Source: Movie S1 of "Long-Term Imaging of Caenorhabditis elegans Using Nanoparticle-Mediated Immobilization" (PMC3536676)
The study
The authors hold living C. elegans between an agarose pad and a coverslip with 0.1 µm polystyrene beads, without anaesthetic, test how well this works, and use it to film single neurons after they are cut with a femtosecond laser.

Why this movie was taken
It is an example of automated time-lapse imaging of one ALM neuron (a mechanosensory neuron) after laser axotomy in a young adult on a 10% agarose pad sealed with wax. In these experiments the process was cut 10, 20 or 40 µm from the cell soma; which distance applies here is not stated. Single greyscale fluorescence panel, 60X objective; the neuron is bright on a dark background. The fluorescent label is not specified for this movie. Each image is a z-stack (10 planes, 1 µm steps) compressed into one. There are 22 frames; regrowth experiments were scored at 10 h after surgery, but the frame interval and total duration of this movie are not given. No clock or scale bar is visible.

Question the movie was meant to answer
What happens over time to the cell soma, the process and the region of the cut after laser axotomy?

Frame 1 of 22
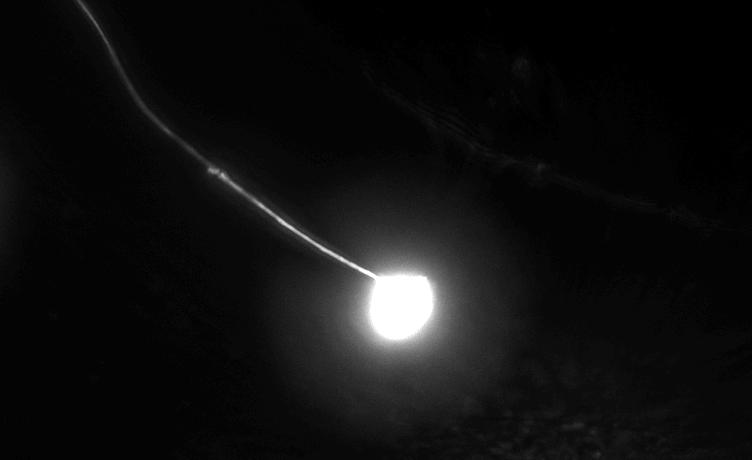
The ALM is a touch receptor neuron on the worm's flank. It has a round soma and one long process running anteriorly just beneath the cuticle, unbranched along the body. From other work, this process carries MEC-4-containing channels that open on gentle touch and a bundle of unusually large microtubules along which motors move cargo to and from the soma. It also makes synaptic contacts through a branch near the head. Cutting it separates the distal axon from its source of proteins and organelles. In C. elegans, injury admits calcium and engages the DLK-1 kinase pathway, which helps the stump rebuild a growth cone. The experiment asks whether and where this neuron regrows.

Here the neuron appears freshly injured and not yet growing. Its process leaves the soma smoothly, then is interrupted by a small, irregular pair of bright swellings, probably the cut ends lying almost in contact. The axon beyond is dimmer but continuous, so the distal segment has not fragmented; the dimness could reflect lost label or simply depth. A swelling without complete severing cannot be excluded from this frame alone. The soma is rounded and shows no extra outgrowth, although its saturated signal would hide internal changes or very short protrusions.

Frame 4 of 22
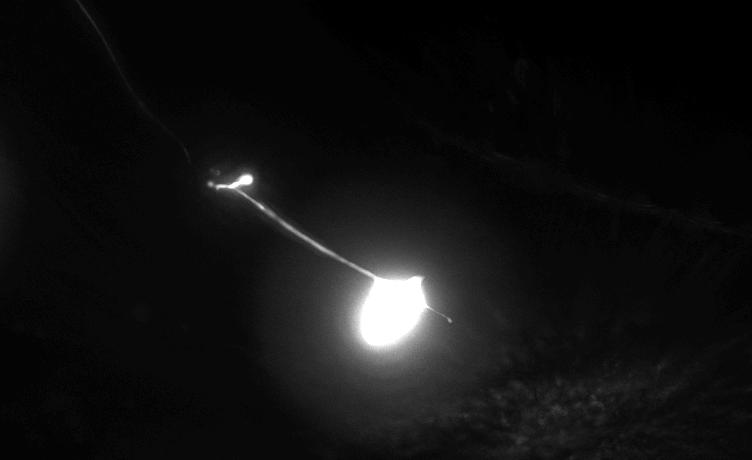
The ALM has begun responding to the injury at two sites. At the cut, the proximal stump keeps its connection to the soma and builds a two-armed ending: a faint forward spur, plus a side branch tipped by a bright bulb that appears by frame 3, enlarges by frame 4 and points back toward the soma. This is probably an early growth cone, fed by cargo and membrane still arriving from the soma. A retraction bulb, where transported material piles up, is the alternative; continued extension would favour growth.

The distal axon now ends short of the stump across a clear gap, which settles the earlier doubt: the axon is severed. The distal segment has dimmed to about a third of its first brightness but remains continuous, so it is losing label or moving out of focus rather than fragmenting.

The soma has stretched from round to teardrop-shaped, and a fine, bead-tipped process projects from the side opposite the axon from frame 2. It is probably new sprouting, because nearly all wild-type ALMs carry only the anterior process [PMC8017444] and none showed here in frame 1. A short pre-existing neurite revealed as the soma shifted cannot be excluded.

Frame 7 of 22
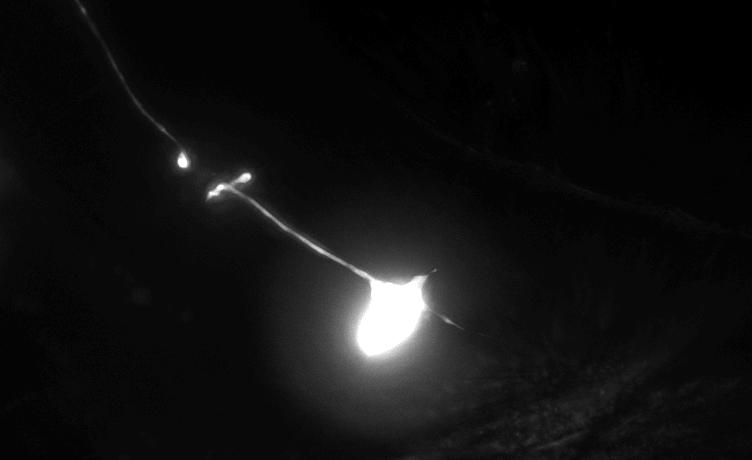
The severed ALM is probing with short protrusions, but its stump has not made lasting forward growth. The stump's forward arm thickens and puts out a fine, curved filament at frame 5, which is reduced to a trace by frame 6 and gone by frame 7. This is probably a filopodium-like extension that failed to stabilise, perhaps because microtubules did not invade it, though it could have left the focal range. The side branch keeps its bulb without lengthening, which weakens my reading of it as a growth cone and favours stalled cargo.

The distal axon brightens along its length, so its earlier dimness was mostly focus, not label loss. Its cut end carries a bulb that enlarges from frame 5 to 6, probably as dynein still moves cargo toward the missing soma, or as the membrane reseals and retracts. The gap remains.

The soma elongates further, its shoulder sharpens into a second fine-tipped projection, and the posterior process lengthens modestly, favouring active sprouting there.

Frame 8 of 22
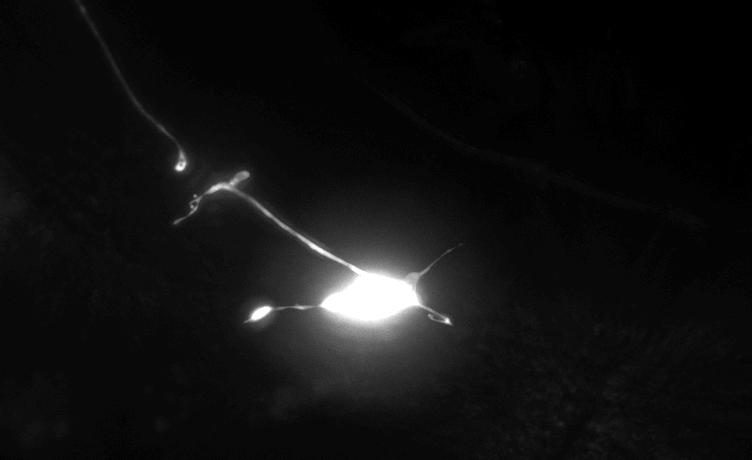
The ALM is now sprouting vigorously from its soma as well as from the stump. In one interval the teardrop soma reshapes into a spindle, and its anterior-facing end sends out a thin new neurite ending in a large, bright swelling with a fine tip beyond it. This is probably a growth cone packed with soma-derived cytoplasm. An exopher, a large vesicle that stressed touch neurons, ALM above all, extrude on a thin thread, is possible; but those typically bud from the side of the soma opposite the axon [PMC10023159], whereas this swelling faces anteriorly and carries a leading filament. The shoulder projection lengthens severalfold, while the posterior process curls back near its tip, suggesting that it is exploring rather than steadily extending.

The stump's forward arm lengthens into a thin, looped filament that veers past the distal end, so the cut ends have not reconnected. Its side-branch bulb dims, perhaps as material is redistributed, which weakens my stalled-cargo reading. The distal bulb now looks ring-like, perhaps through membrane curling or vacuole formation, but its axon remains continuous.

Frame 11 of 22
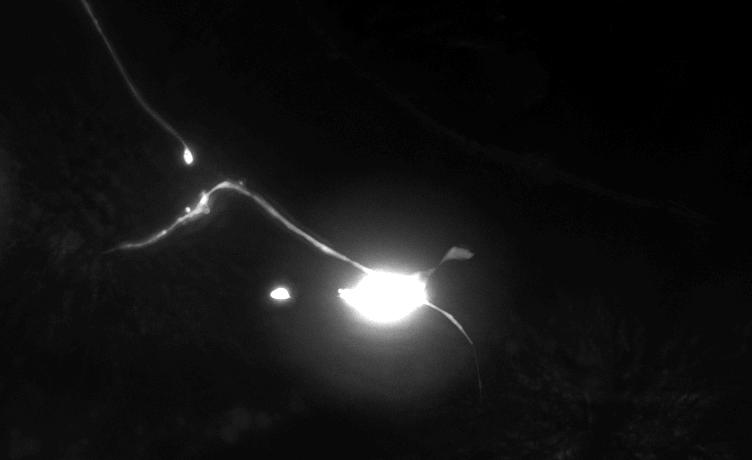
The ALM's stump is now truly regrowing. Its forward arm straightens and more than doubles in length by frame 10, then draws back slightly at frame 11 while small side protrusions and a thickening appear behind the tip. Microtubules have probably entered and stabilised this arm, where earlier filaments failed. The side branch shrinks to tiny beads by frame 9, consistent with its membrane being resorbed as one arm wins. Growth bypasses the distal bulb, whose axon stays continuous, so there is still no reconnection.

The neurite from the soma's anterior-facing end fares differently: its swelling more than doubles in area by frame 9 while beads form along the stalk. At frame 11 the stalk and tip vanish, leaving an isolated bright body of less than half that area and a short stub. The stalk may have broken, as when an exopher is shed, or the contents may have drained back through a thread too thin to see; the soma looks slightly larger, which fits drainage, although saturation makes that weak evidence. Either way, this neurite has failed as a growth cone for now.

The posterior process uncurls and extends, while the shoulder projection shortens, then re-extends with a broad, fan-like end, probably a lamellar growth cone.

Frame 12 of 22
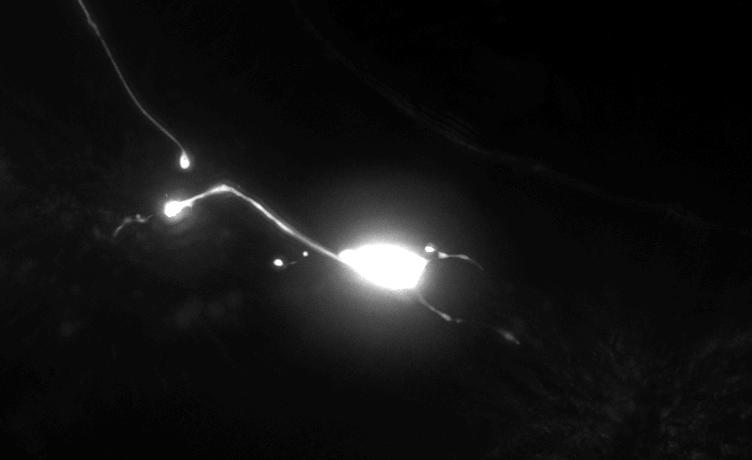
The ALM's regrowing arm has lost its consolidation. Membrane and cytoplasm have pooled into one large, bright bulb near the thickening seen earlier, and beyond it the arm is reduced to a faint, beaded, kinked thread that ends somewhat short of its previous reach. The outer part probably thinned as its contents drained back or cargo stalled at the bulb, so my earlier inference of stable microtubules along this arm now looks too strong, at least beyond the bulb. The shaft back to the soma remains intact, and the distal axon is still continuous and unconnected.

The isolated body near the soma shrinks sharply and now has a small bead and a wisp of thread on its soma-facing side. This fits a broken stalk with fragmenting remnants, or a neurite still being withdrawn along a link too thin to see. The soma has moved closer into line with its axon, so a blunt anterior knob, probably the earlier stub, now lies against the axon's base.

The shoulder's fan collapses into a slender filament with a basal bead. The posterior process swings to a new course and becomes beaded with a swollen tip, suggesting continued exploration with little net gain.

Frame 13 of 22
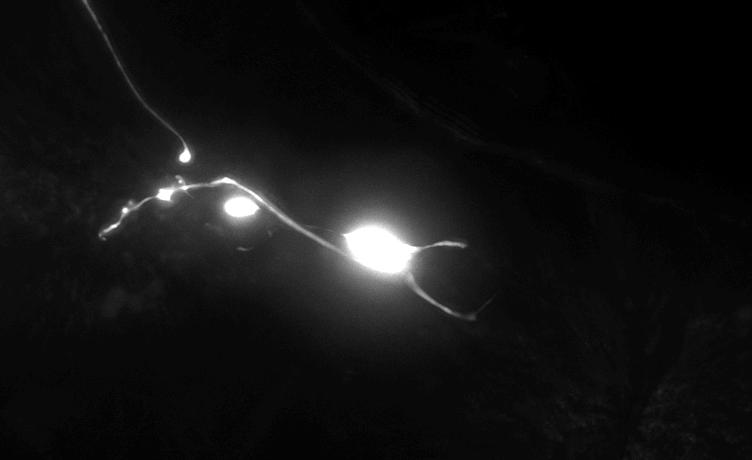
The ALM has moved a large amount of cytoplasm into a new swelling beside its axon, and has also refilled its regrowing arm. A big, bright body now lies beside the axon shaft, tapering toward the soma, while the soma looks about a fifth smaller and has a sharp anterior corner trailing a very faint thread along the axon toward this body. This is probably the swollen end of a thin neurite from the soma's anterior corner. A second, larger exopher on a thin tether remains possible, and saturation makes volumes unreliable. The earlier isolated body is gone from its former place, where only faint wisps remain; it may have been withdrawn, refilled as this body, or broken up.

The arm's large bulb shrinks as the thread beyond it thickens and brightens into a beaded process reaching slightly farther. The bulb was therefore a transient cargo pool, not a lasting collapse. A short hooked side branch points toward the distal bulb without touching it.

At the soma's posterior end, the shoulder filament loses its basal bead, while the other process shortens and ends in a small triangular foot with a fine, turned filament, probably a growth cone changing direction.

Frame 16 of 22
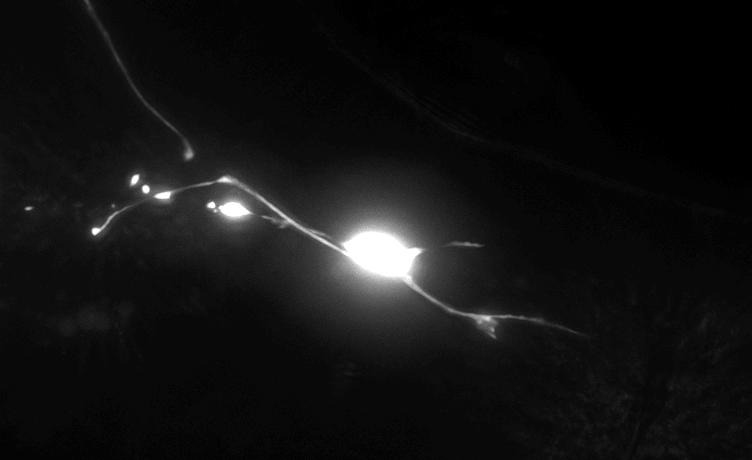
The ALM now puts its clearest growth into the posterior process, while its regrowing arm nearly stalls. The posterior process's foot spreads into a small fan at frame 15 and sends out a fine filament, which by frame 16 is longer and thicker and has left the fan behind as a side lobe. The filament has probably been consolidated by microtubules and cytoplasm entering it. The shoulder filament fades at its base, through thinning or loss of focus.

The arm's tip gains little; its outer shaft thins between bulbs as contents probably pool into them. The distal bulb is at its largest at frame 14, then collapses to a small, dim remnant by frame 16, though its axon stays continuous. At frame 15 bright, separate beads appear between this bulb and the arm, and they move away from the bulb by frame 16. They may come from the arm's side branch or from material shed by the distal bulb. Reconnection looks no closer.

The large body beside the axon tapers into a strand that meets the axon, with a second strand visible beyond, reaching the soma's anterior corner. This supports a swollen neurite over a shed vesicle, although a tethered exopher remains possible. The body loses over a third of its area and buds small beads on its far side.

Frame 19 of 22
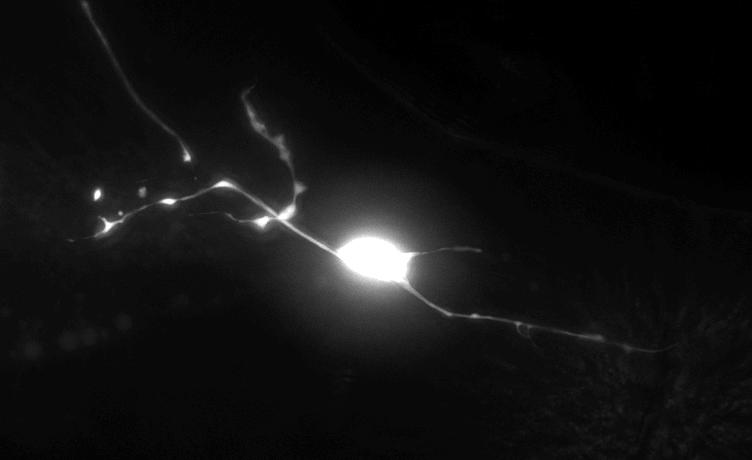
The ALM grows a new branch beside its axon as the swollen body there empties. The strand joining the soma to this body brightens. As the body shrinks and draws back toward the axon, a bare filament at frame 17 thickens into a branch by frame 18, continuous with that strand, and reaches about three times its first length by frame 19, with bulges and small side spikes. Cytoplasm and membrane probably flow from the body, and perhaps the soma, into this branch. The body is left as a small bulb with a fine anterior thread, as expected of a swollen neurite ending rather than a shed vesicle. By frame 19 its strand is no longer separable from the axon, through overlap or thinning.

The posterior process keeps extending, to about half as long again as at frame 16, and its side lobe is gone by frame 17, supporting consolidation; only short twigs appear on it later. The regrowing arm's tip repeatedly opens and withdraws filopodia with little net gain, while the beads beside it disperse, probably as detached fragments. The distal axon remains continuous and unconnected; the new branch grows past its cut end without touching it.

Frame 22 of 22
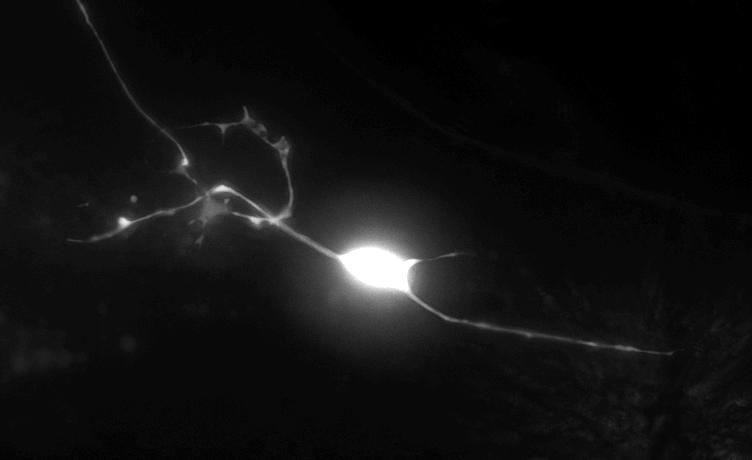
The ALM now sends two growing outgrowths toward the severed distal axon, which has still not degenerated. The anterior thread of the small bulb beside the shaft gives way to a broad, spiky sheet by frame 21, probably an actin-rich growth cone, while the bulb itself persists at its base. A faint wisp lies in the gap at frame 21, and by frame 22 a fine, beaded bridge spans from this sheet to the distal cut end. Meanwhile the other branch bends around, and its new filopodium extends toward the distal shaft but fades just short of it.

The bridge is the first apparent contact, although the z-projection could superimpose separate processes. Severed *C. elegans* axons can rejoin through EFF-1-mediated membrane fusion, but without EFF-1 the segments can touch and still not fuse [PMC10167995]. Cytoplasmic continuity is not demonstrated here.

The second strand from the soma separates from the axon again at frames 20–21, so its earlier disappearance was overlap, not thinning. It probably supplies both outgrowths. The regrowing arm shortens, then re-extends a thin tip with little net gain. The posterior process briefly reaches farther, then withdraws, but its shaft becomes smoother, consistent with consolidation.

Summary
The ALM is a touch neuron whose soma supplies its long anterior axon. Cutting that axon leaves a stump, a cut-off distal segment and a soma that must rebuild its cytoskeleton and membrane; other work implicates calcium and DLK-1. Only frame numbers give time here, because no interval is stated. By frame 4, the stump had two arms and a clear gap separated it from the distal axon. Through frame 7, its protrusions were tentative. From frame 8, the soma became a spindle and sprouted at both ends; a first anterior sprout swelled and was then lost (frames 8–13). The stump's forward arm lengthened by frame 10, bypassed the distal end, and from frame 12 alternated between pooling its contents into bulbs and re-extending. At frame 13, a swollen body lay beside the axon, linked by a thin strand to the soma; it shrank from frame 14, and a branch grew there during frames 17–19. The posterior process became long and smooth. By frame 22, one newer outgrowth apparently bridged to the distal cut end and another stopped just short of the distal shaft, which had stayed continuous throughout.

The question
The movie answers partly. The soma survives, changes from round (frame 1) through teardrop-shaped (frames 2–7) to a spindle (frames 8–22), moves into line with its axon (frames 12–13), and sprouts new processes. The proximal process regrows from its stump but misses the distal end (frames 8–16), with little later net gain. The cut region opens into a gap (frames 3–7), shows a distal bulb from frame 5 that is largest at frame 14 and collapses by frame 16, and is apparently bridged at frame 22. The distal axon does not visibly fragment. Reconnection remains unproven, because the projection could superimpose separate processes and cytoplasmic continuity was not tested. Without a frame interval or scale, growth rates and the 10 h outcome cannot be assigned.

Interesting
1. The swollen body may be a reserve for growth: it shrinks as the neighbouring branch extends (frames 17–19). However, it had already lost over a third of its area by frame 15, before the branch appeared, so some contents may have gone elsewhere, including back to the soma. Confidence is low to moderate. Photoconverting the label within the body would show whether its contents enter the branch.

2. A late outgrowth, rather than the first regrowing arm, makes the only apparent contact, at frame 22. The distal axon might attract such outgrowths, or they might meet it by chance. Confidence in contact is low to moderate. Photoconverting label on one side could test continuity; *eff-1* mutants could test fusion, and ablating the distal segment could test attraction.

3. The posterior process becomes the longest new outgrowth, away from the lost target (frames 16–22), in a neuron that in nearly all wild-type animals has only its anterior process [PMC8017444]. Injury may relax the neuron's polarity, allowing microtubules to support growth at the opposite pole. Confidence in the growth is high, but low in the cause. EBP-2 imaging could reveal microtubule polarity; uncut, identically mounted ALMs would test whether immobilization or light contributes, and *dlk-1* mutants whether injury signalling is required.

